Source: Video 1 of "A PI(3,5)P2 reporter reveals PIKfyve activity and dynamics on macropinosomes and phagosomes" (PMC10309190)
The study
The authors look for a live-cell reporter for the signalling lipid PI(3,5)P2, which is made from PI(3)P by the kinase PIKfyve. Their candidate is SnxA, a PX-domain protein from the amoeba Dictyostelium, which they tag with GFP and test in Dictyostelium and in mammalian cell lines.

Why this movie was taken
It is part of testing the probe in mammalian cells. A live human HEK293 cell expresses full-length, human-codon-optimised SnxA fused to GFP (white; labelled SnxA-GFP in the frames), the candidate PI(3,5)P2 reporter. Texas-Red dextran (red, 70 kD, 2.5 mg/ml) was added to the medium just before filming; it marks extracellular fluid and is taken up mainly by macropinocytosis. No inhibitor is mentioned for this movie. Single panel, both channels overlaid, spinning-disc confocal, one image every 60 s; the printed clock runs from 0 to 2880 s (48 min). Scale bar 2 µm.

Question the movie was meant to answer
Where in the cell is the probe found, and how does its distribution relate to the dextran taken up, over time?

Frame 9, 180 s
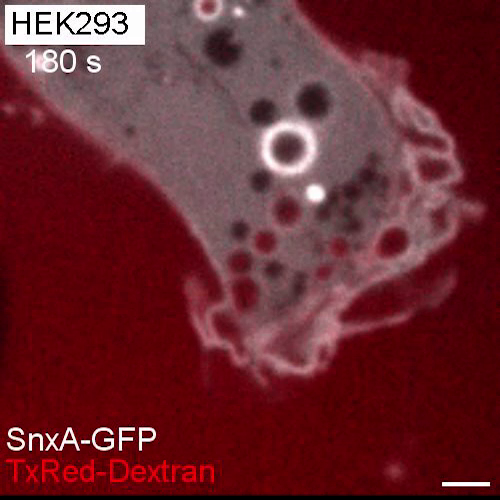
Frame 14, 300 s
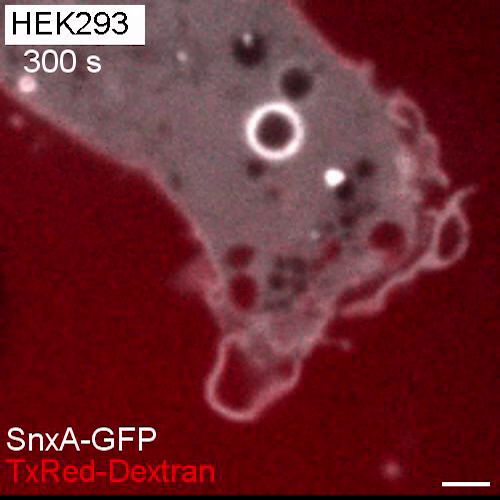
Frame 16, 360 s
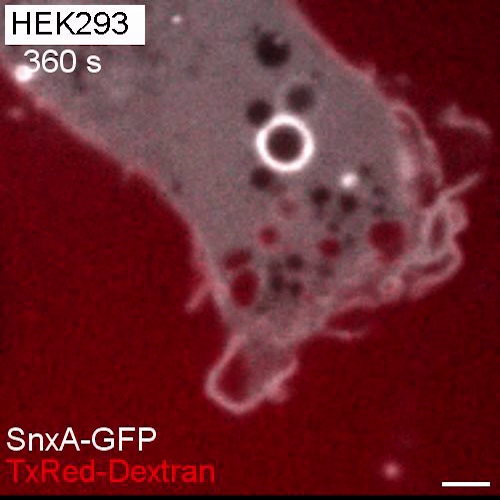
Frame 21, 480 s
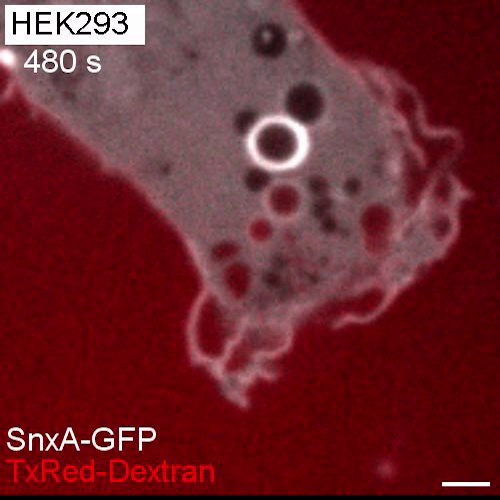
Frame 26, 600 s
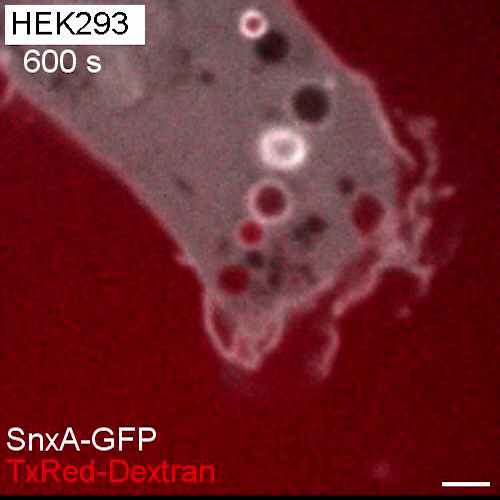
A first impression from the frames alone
Dextran vacuoles of similar or greater age never recruit SnxA, so time since uptake does not set the switch. Seen: the oval vacuole (180 to about 1260 s) and one near the cell edge (180 to 1560 s) stay rimless while a pair a few micrometres away becomes strongly rimmed. Inference: there may be two fates of macropinosome, one PIKfyve-competent and one recycling or stalled, or the rimless ones may still be connected to the medium. The SnxA-positive pair lies deeper, so position or transport away from the cortical actin zone may license the switch.

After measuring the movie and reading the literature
Two of four fluid vacuoles stayed uncoated
In one human cell, two of four followed fluid-filled vacuoles, both near the cell edge, stayed without a coat of the PI(3,5)P2 probe for 16 to 23 minutes, while the other two became strongly coated by 8 and 11 minutes into the movie.

Closure, maturation stage and 3D position, which the interpretation needs, cannot be tested in this movie. What can be tested is whether four dextran vacuoles in one cell switch on SnxA after a common delay. They do not: two of four never formed a ring while followed.

Two vacuoles were inside at the start. The larger (B) carried little probe until it was ringed at 480 s (1.2 times cytoplasm), reaching 1.4 at 540 s and 1.7-1.9 later; blur at 240-420 s means its onset could be earlier. The smaller (A) passed 1.2 at about 660 s and reached 1.8. An oval one behind the side ruffles (O) stayed at 0.95-1.04 from 300 to 1260 s, and one near the lower edge (E) at 0.84-1.04 from 180 to 1560 s. Occasional single bright sectors never became a ring. Their lumens are as dark as B's in ringed images, so a ring would have been visible. They were not older at the same moment: O was still in the ruffle zone at 0-120 s. They were followed to a greater age than the others had at onset.

Closure is only partly supported. While medium dextran rose 14-18% per 1000 s, O rose 4±2% (6±3% after blur correction), which favours sealing. E was flat in raw signal but 11±2% after correction and ended near medium level, so it may be open or simply shrinking. Ringed B rose 24%, so the test is uncalibrated.

O and E were nearer the edge on average, but the position idea is weak: O was bare at 2.5 um while A was ringed at 2.3-2.4 um, and A and B sat deep for minutes before onset. A SnxA particle touched O without leaving a coat.

The paper notes SnxA-negative dextran vesicles and infers transience; its Fig. 3G shows only the coated pair, late. For O and E, watched from entry, a lost ring is unlikely. The nearest known result is in HEK293A, where only a small subset of PI(3)P vesicles convert to SnxA; in RPE1 about 40% of new macropinosomes gain PI(3)P. What is left as new is the side-by-side, time-followed non-recruitment of two vacuoles.

The cause is untested. I favour hold-up at an early stage near the cortex (about 35%), level with broad random onset (about 35%), then chance fusion (15%) and an open pocket (10%). It is a modest lead from one cell.

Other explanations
1. Broad random onset with no separate fates (about 35%). For: only 2 against 2; A and B differ in onset; in HEK293A only a small subset of PI(3)P vesicles switched to SnxA. Against: no onset in 16-23 min. Not excluded.
2. Coat delivered by chance fusion with SnxA-positive particles (about 15%). For: a bright particle sits by B at 0-120 s; another docks at the A-B junction at 1140-1260 s as B's rim goes 1.57 to 1.74; in Dictyostelium PI(3,5)P2 arrives partly by fusion. Against: a particle touched O at 840 s and left it at 0.97-0.99.
3. Still open to the medium (about 10%, mostly for E). For: E's blur-corrected rise (11.3±2.4) matches the right-hand medium (14.1±1.4) and E ends near medium level. Against: E's raw signal is flat to 1200 s; O does not follow the medium.
4. Focus or display artefact (under 3%). Against: lumens as dark as B's in rimmed frames.
5. The paper's transience, with the ring already lost or missed (about 3%). Against: O and E were watched from entry every 60 s; B's rim lasted at least 18 min and A's at least 24 min.

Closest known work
PMC13637729 (opened), nearest: HEK293A cells with SnxA and a PI(3)P probe; the switch takes about 4 min and occurs only in a small subset of PI(3)P vesicles. Left as new: two dextran vacuoles followed from uptake for 16-23 min without a ring, beside two that gained one.
PMC10309190 (source, passages opened): same movie; reports SnxA-negative dextran vesicles as evidence of transience.
PMC8590015 (opened): RPE1; new macropinosomes are irregular and actin-caged; about 40% gain PI(3)P, the rest collapse. Differs: PI(3)P and Phafin2, not PI(3,5)P2; O and E persisted.
PMC13143211 (opened): Dictyostelium; SnxA-positive macropinosomes are a subset that fuses with phagosomes.
PMC8203412 (abstract only): macrophage cups diverging into Rab10 tubules.

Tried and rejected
Open-pocket test using the natural rise in medium dextran: favours sealing for O, inconclusive for E, uncalibrated because B rises as much as the medium. Position as a sharp threshold: rejected, A and O overlap and A and B were deep before onset. Focus loss: rejected by lumen darkness. A complete but weak ring: rejected by 8-sector measurement. A census of all vacuoles, including dextran-free ones, failed or gave no output, so there is no population fraction and no null distribution; other rimless dextran vacuoles seen were not counted. Tracking E past 1560 s was contaminated by neighbours and is not used.

